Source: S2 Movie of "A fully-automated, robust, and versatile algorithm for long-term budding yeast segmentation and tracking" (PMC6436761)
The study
The authors write software that finds the outline of each budding yeast cell (Saccharomyces cerevisiae) in time-lapse images and follows it over time, and test it on different cell shapes, objectives and imaging methods.

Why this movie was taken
It is the test case of cycling cells under a 63X oil objective. By the methods, the cells are diploid strain PK220, untreated, growing in SCD (2% glucose medium) at 25°C in a microfluidic chamber where they can spread only sideways. Both panels show the same field: right, phase contrast alone; left, phase contrast with the computed outlines drawn on top, each cell in its own colour. The colours are software labels, not fluorescent markers; no fluorescence is labelled as shown. The software works backwards from the last frame, but the movie clock runs forwards. One frame every 3 min, 100 frames, printed clock 003 to 300 min. No scale bar is visible in the frames supplied.

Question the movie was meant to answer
How do the computed outlines compare with the cell edges seen in phase contrast over time, including where cells touch?

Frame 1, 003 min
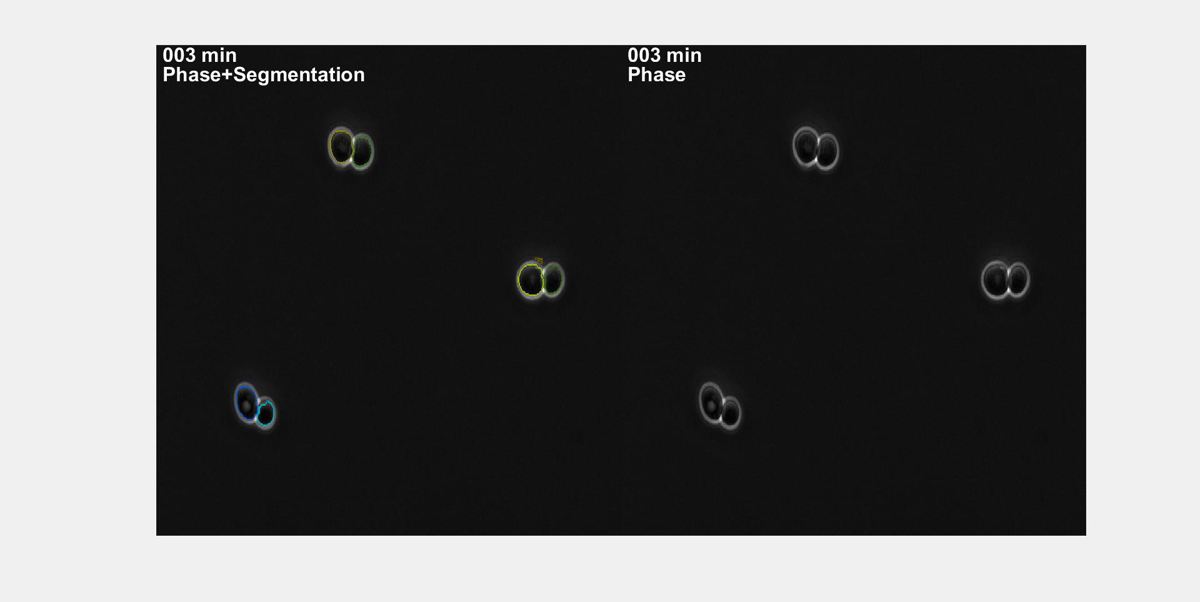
Budding yeast divide asymmetrically. A cell commits in G1, Cdc42 polarises actin and secretion to one site, and new wall and membrane build a bud there. A septin ring marks the neck, the nucleus divides through it, and cytokinesis and a septum then part mother from daughter, although the walls can stay attached. Diploids usually bud from either pole. In other work with glucose medium near this temperature, a cycle takes roughly two hours, so 300 min should allow two or more rounds. The cells can spread only sideways, so growth should bring more of them into contact, testing whether outlines follow true cell edges.

Three separate mother–daughter pairs are present now. The smaller partner covers roughly three-quarters of its companion's outlined area in the upper pair, two-thirds in the right-hand pair and half in the lower-left pair, so these are large-budded or just-divided cells; phase contrast cannot show whether cytokinesis is complete. The outlines run just inside the phase-bright rim, apart from a notch cut into the smallest cell's contour, and a border divides each pair where the walls meet. One cell in the right-hand pair also carries a tiny extra outline on its upper edge, where phase shows no clear bud. It is possibly a bud site carried back from later frames by the backward tracking, or a false detection; the next frames should tell.

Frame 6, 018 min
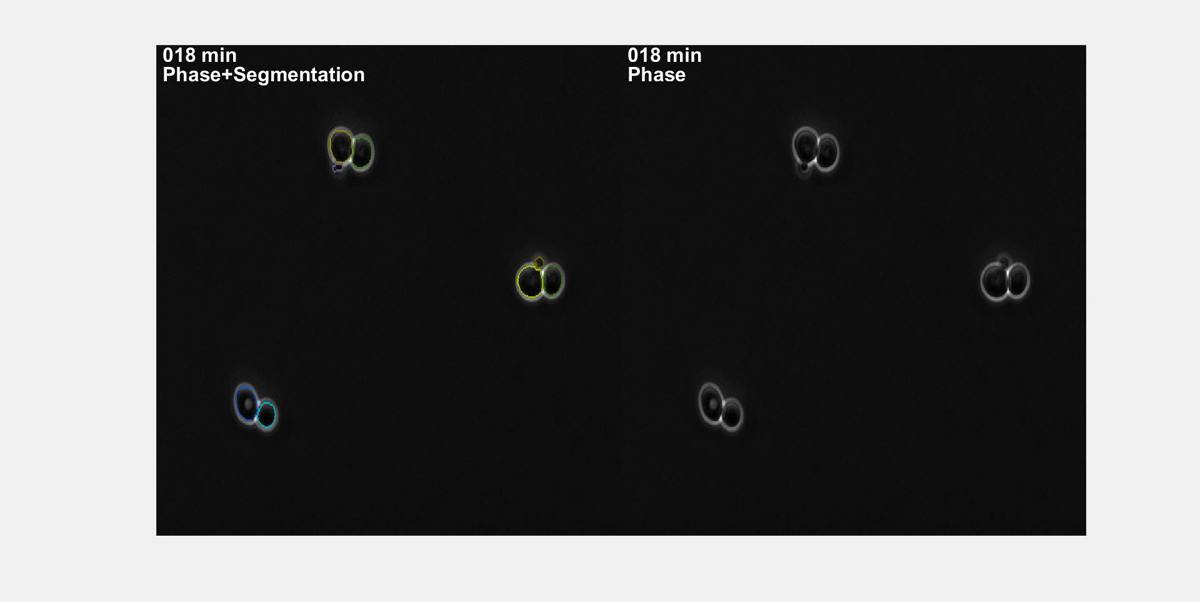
Two cells have started a new cycle by budding: the larger partner of the upper pair at its lower end, and the larger partner of the right-hand pair on its upper edge, close to the junction with its neighbour. Both buds become discernible in phase from about 12 min and are small but clear by 18 min. A cell normally rebuds only after completing its previous division, so these two pairs have probably divided and are held together by their walls.

The smaller partners show no bud, but each enlarges as a whole cell, by about 5–15% in outlined area, while the budding partners' bodies do not. That fits daughters in G1, which in other work grow before reaching Start and so take longer to bud (PMC2756959). The lower-left pair has not rebudded; its smaller member is gaining size fastest.

The right-hand bud appears where the extra outline already sat at 3 min, favouring a bud site carried back by tracking over a false detection. The upper bud's outline, first drawn at 9 min, is still ragged and covers only part of the faint bud, while the larger cells' outlines keep following their rims.

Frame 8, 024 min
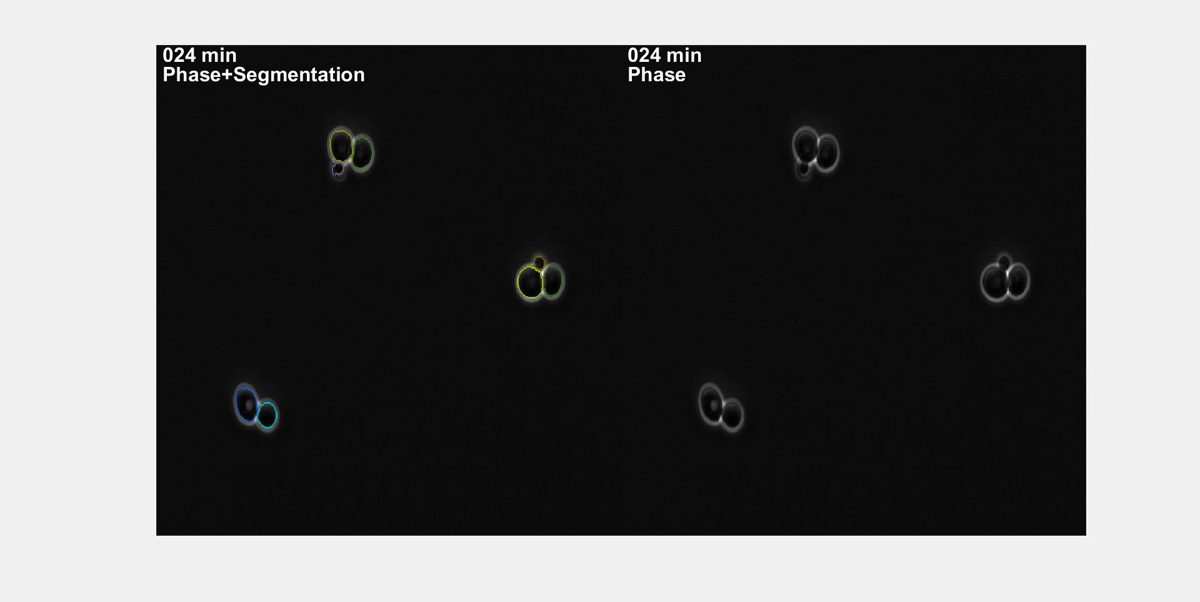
The two budding mothers are putting their growth into their buds. Both buds are slightly larger and more distinct than at 18 min, while the mothers keep about the same size and position. In other work, this follows from Cdc42 at the bud cortex organising actin cables that carry secretory vesicles through the neck, so new wall and membrane go to the bud rather than the mother. Their smaller partners still show no bud and continue to enlarge slowly as whole cells.

The lower-left pair has not rebudded either, but its smaller member is clearly growing and is now nearly a fifth larger in area than at the start, while its larger partner changes little. It could be a bud still growing before division, or a daughter in G1.

As the buds gain a clearer phase edge, their outlines become rounder and more complete. The upper bud's outline is less ragged than before but still lies inside its faint rim, and the mother–bud borders stay at the necks.

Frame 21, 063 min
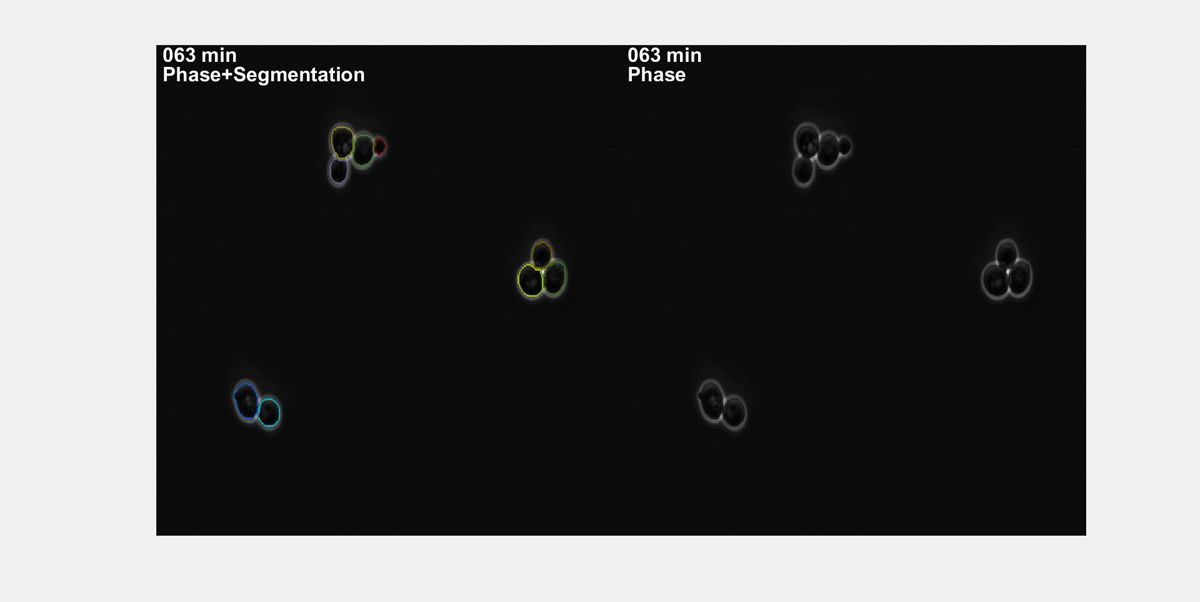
The upper pair's smaller partner has now started its own cycle. Its bud appears at about 45 min on the end facing away from its sister and is small but distinct by 63 min. It lags the larger partner's bud by roughly half an hour, which fits the longer G1 expected of a daughter. The site fits too, since diploid daughters in other work usually bud first opposite their birth end (PMC3577668). The cell enlarged by almost a fifth before budding and then stopped, as expected when growth is redirected into a bud.

The two earlier buds have grown steadily to over half their mothers' length, while the mothers changed little, so polarised delivery probably continued. Both remain joined to their mothers, and mitosis cannot be seen here. The other two smaller partners are still unbudded and keep growing as whole cells, the right-hand one by about a third and the lower-left one by about half in area since the start, probably toward the size needed for Start. In the lower-left pair, the larger cell has a slight corner on its outer upper edge at 63 min, possibly a bud starting.

The upper bud's outline now closes around the whole bud. The right-hand bud has grown against its mother's sister, yet the three outlines stay separate, with the mother's slightly notched at the bud.

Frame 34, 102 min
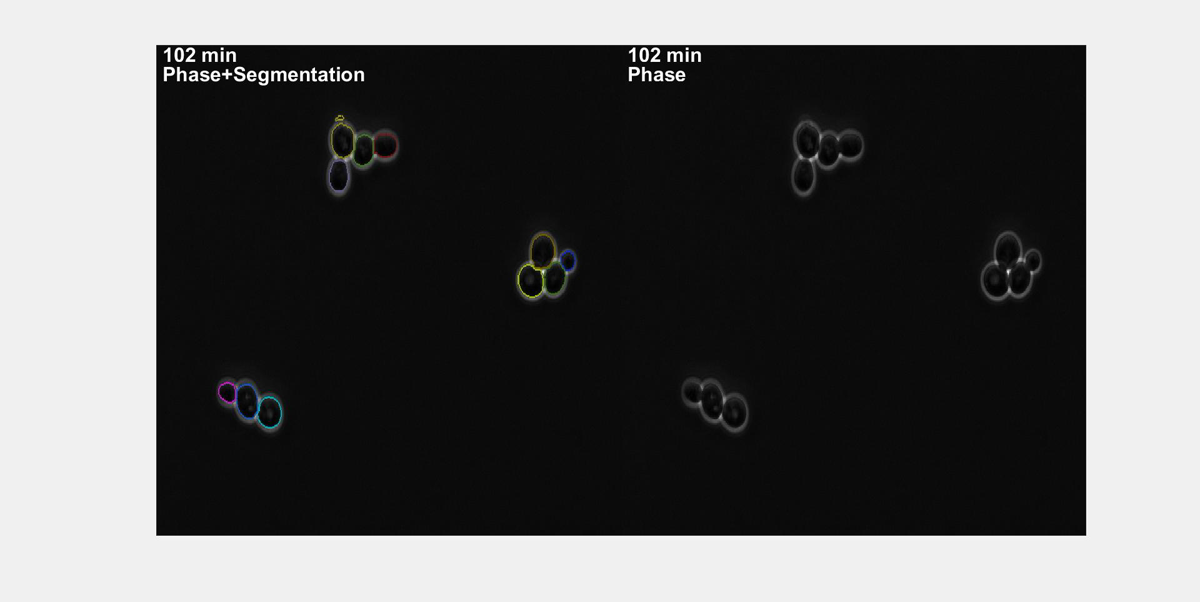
Every founding pair now has at least one cell in a new cycle. The corner on the lower-left pair's larger cell was indeed a bud: it is outlined by 69 min and has grown steadily opposite the unbudded partner, so that pair had probably divided already. That partner, still unbudded, has doubled its outlined area since the start and nearly matches the larger cell, so its long G1 is one of whole-cell growth. The right-hand pair's smaller partner begins budding at about 75 min, roughly an hour after its sister, again fitting a longer daughter G1, and its body stops enlarging once the bud grows. The bud on the upper pair's smaller partner has nearly reached its mother's size, and the right-hand group's first bud now equals its own.

The upper pair's larger cell may be starting its second bud, at the end opposite its first. Phase shows only a faint hint there at 102 min, but the timing, about 90 min after the first bud, and the bipolar site are plausible; if real, its first daughter has probably separated.

That site's outline is fragmentary and detached from the mother's. The other new buds gained closed outlines as their edges sharpened, and borders stay at the contacts.

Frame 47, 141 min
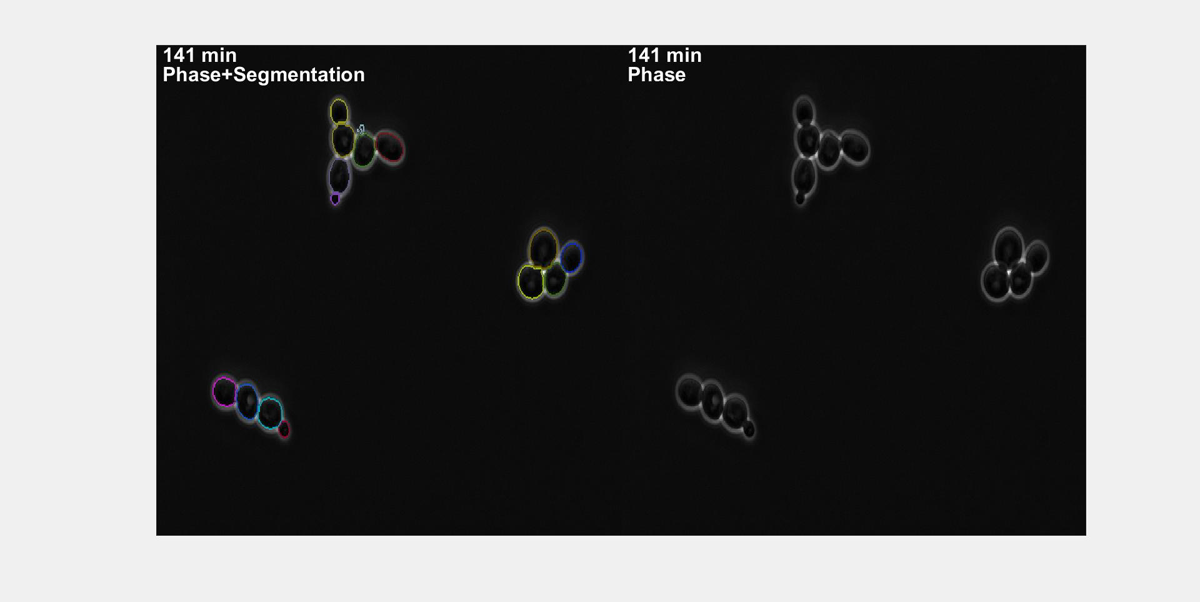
The upper group has entered a second generation of budding. Its larger founder's second bud is now confirmed, growing from a faint trace at 102 min to over half its mother's length. Its first daughter then buds at its free end by about 129 min, nearly half an hour after the mother, which fits a longer daughter G1 and implies that these two cells have divided. The lower-left group's previously unbudded partner also buds, at about 123 min, opposite its sister and roughly an hour behind her. Its body, having doubled in area, then stops enlarging, so growth has passed from the whole cell to the bud.

Older buds in all three groups enlarge while most mothers change little. The right-hand group shows no new bud, yet its first daughter has outgrown her mother, reaching about a quarter more area by 141 min. Whether she is still a bud or already a separate cell is unseen, since relatives here stay attached.

Outlines of new buds still sharpen with their phase edges: the first daughter's contour tapers at its tip before its bud gets a separate outline, while established contacts stay divided. A fragment on the upper group's smaller founder at 141 min has no clear phase counterpart and may mark an incipient bud.

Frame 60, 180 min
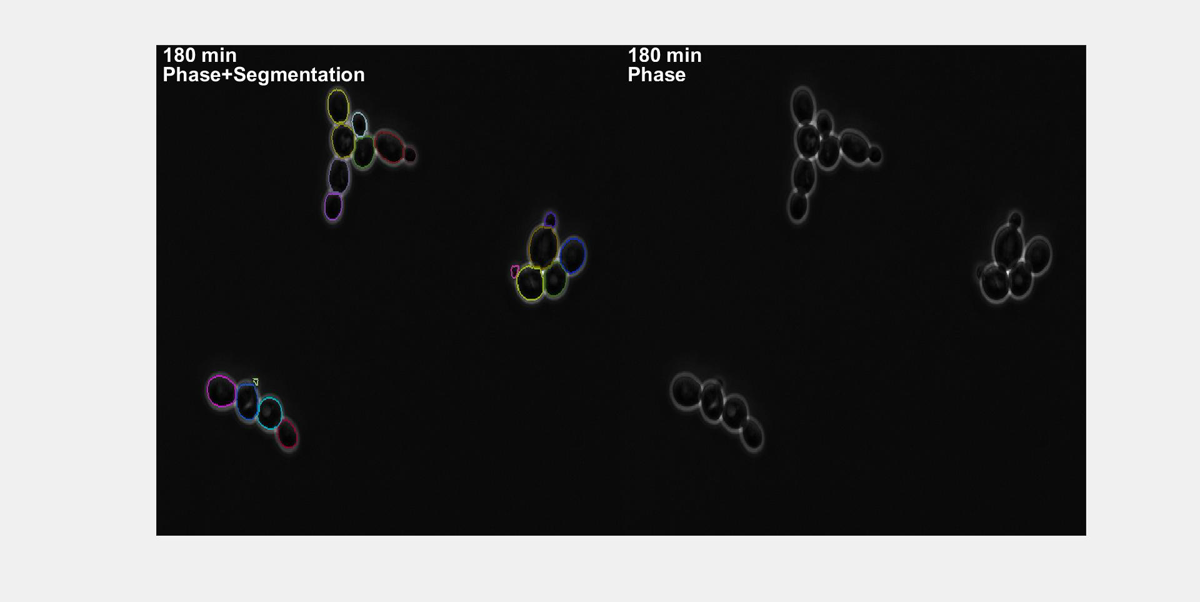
Budding now spreads to cells in every group. In the upper group, the fragment on the smaller founder proves to be its second bud: a rim is discernible in phase by about 153 min, roughly 100 min after its first bud appeared. Its daughter buds at the free end by 159 min, shortly after its mother, implying that those two had divided.

The right-hand group breaks the usual order. The large first daughter buds at about 168 min, opposite her birth end, and her mother follows at about 174 min, some 160 min after her first bud. The daughter is by then nearly a third larger than her mother, beyond the size at which the other daughters have budded, so smallness cannot explain her late start. The mother's own body, constant until about 80 min, also swells by about a fifth before she rebuds. A mother feeding a bud normally stays constant, so the pair had possibly divided on time and then both grew unbudded in a long G1. A late division with depolarised growth, or vacuole swelling, could also do this; nuclei and septa are unseen.

Earlier buds keep enlarging. Outlines close around buds with sharp rims, but the right-hand mother's faint bud is only partly traced. The fragment on the lower-left group's larger founder has just a faint phase hint, possibly a second bud.

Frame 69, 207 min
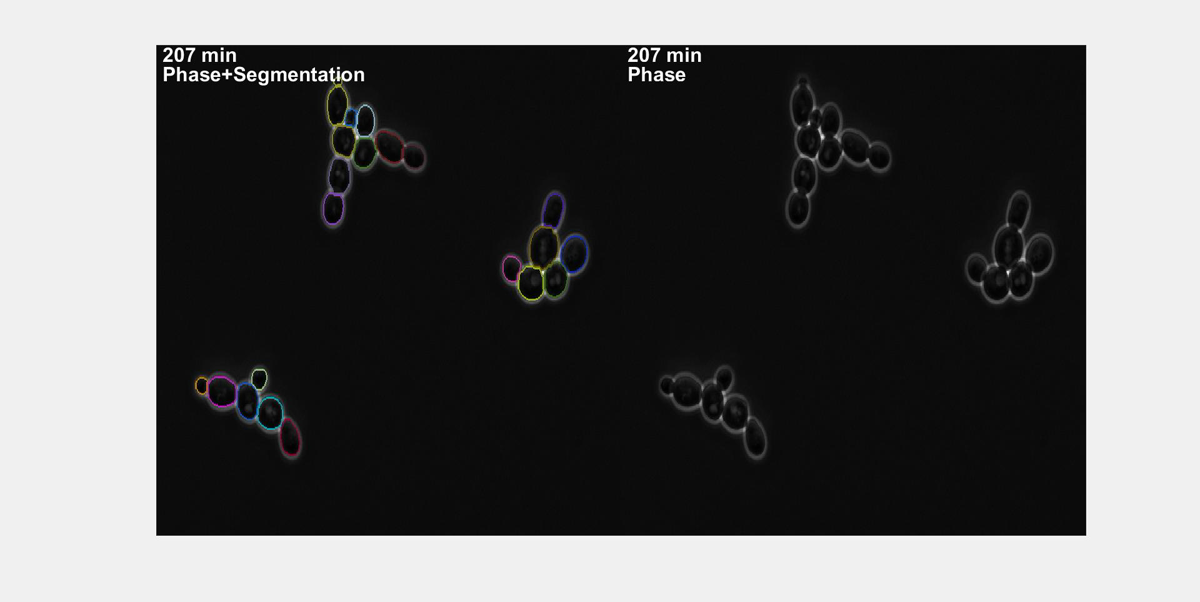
Cells in the upper and lower-left groups have re-entered the cycle, while buds already formed keep growing. The lower-left larger founder's fragment proves to be her second bud, distinct by 189 min and about two hours after her first. Her first daughter, already slightly larger than she is, buds at her free end by 189–192 min, only some 10 min behind, implying that the two had divided.

In the upper group, another bud becomes visible in the cleft from about 195 min, seated on the larger founder's shoulder. It is probably her third, roughly 95 min after her second: the neighbour on one side is itself still a bud, and the second daughter on the other side is starting a tiny bud at her free end by 201–204 min.

The right-hand group's two buds expand quickly while their mothers barely change, consistent with continued polarised secretion. The daughter's bud is elongated, the mother's rounder. The neighbouring founder has no new bud, but her body, constant while her bud first grew, has enlarged by about a fifth since 141 min. She has probably divided and is growing in G1, although division is not visible.

The right-hand mother's bud now has a closed outline. The cleft bud's contour is irregular where neighbouring rims merge, and the upper tip bud is only partly traced.

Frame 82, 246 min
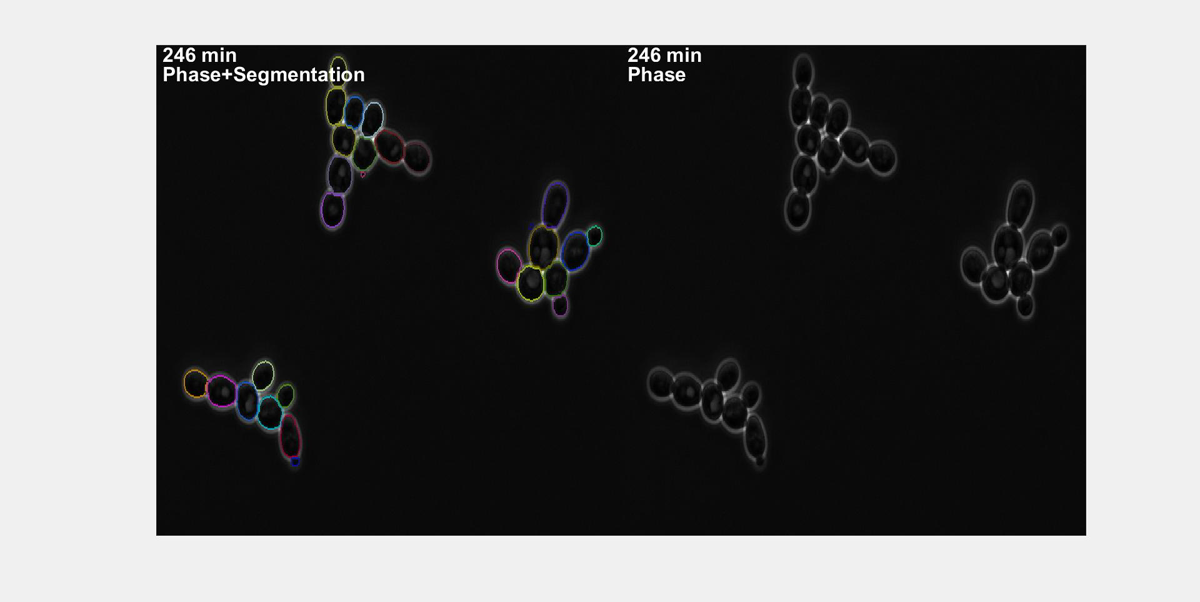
Budding now resumes in the lineages that had lagged. The right-hand group's last founder to rebud starts her second bud by 219–225 min, at her lower free edge, roughly 150 min after her first, with her body about a quarter larger than at 141 min. Her large first daughter, about a tenth bigger than she is, buds at her outer end within some 10 min, implying that the two had divided. This repeats her sister's family: a long interval in which the mother's body finally swells, a large daughter and little daughter delay. Growth of both bodies before rebudding favours a long unbudded G1, though division is unseen.

In the lower-left group, the smaller founder rebuds by 219–225 min, about 100 min after her first bud. Her daughter, smaller than she is, buds at her free tip some 20 min later, so daughter delay varies with relative size.

Most mothers change little as their buds enlarge. The upper group's first daughter is an exception: she has not rebudded two hours after her first bud, and has grown by about a quarter since 186 min. The cleft bud widens and probably pushes its neighbour outward. Its outline becomes smoother, and borders hold at these tight contacts. The detached fragment beneath the upper group's smaller founder matches a bump in phase from 243 min and a tiny bud by 246 min, probably her third.

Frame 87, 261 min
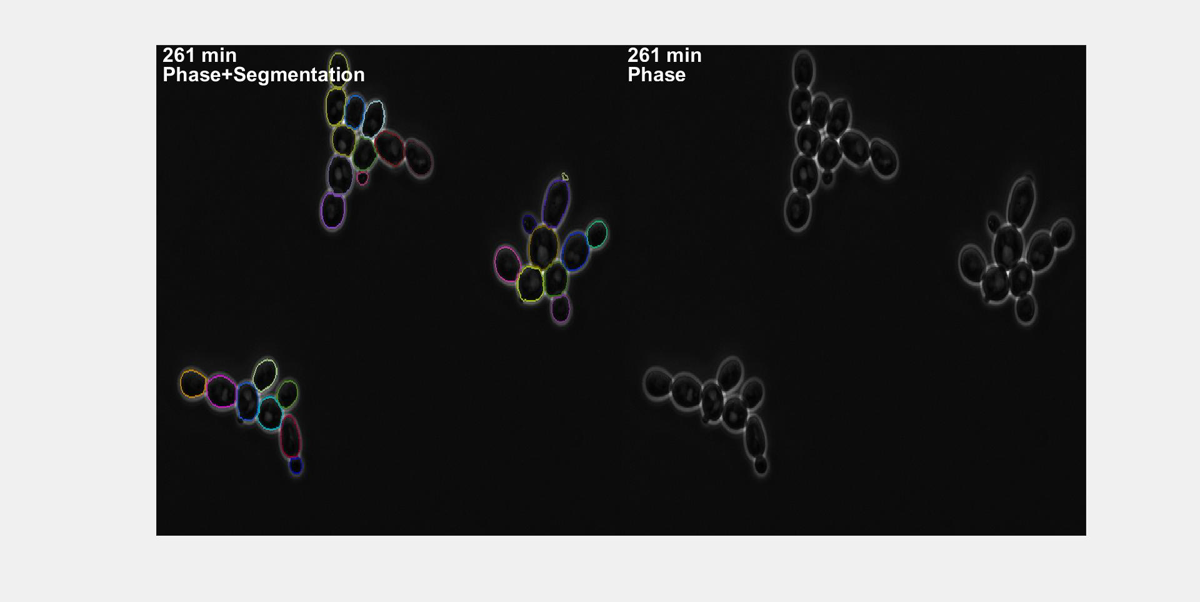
The right-hand group's large first daughter has started her second cycle, only about 80–85 min after her first bud, against some 160 min for her mother's first interval. Her new bud goes from a trace at 249–252 min to a clear rim by 258 min, on the shoulder beside her first bud's neck, implying that this earlier bud has probably divided off. The short interval suggests that her family's earlier slow cycle was not a lasting lineage trait; her large size may spare her much G1 growth. Her elongated daughter may already be budding at her free tip.

The upper group's fragment proves to be the smaller founder's third bud, roughly 95–100 min after her second. The lower-left larger founder shows a small bulge at her lower edge and the right-hand founding mother a slight dent at hers by 258–261 min, probably third buds starting in both. Young buds elsewhere keep enlarging while most mothers change little.

Outlines close around the two confirmed buds. The tip fragment is detached and only partly matches a faint phase edge; established contacts stay divided.

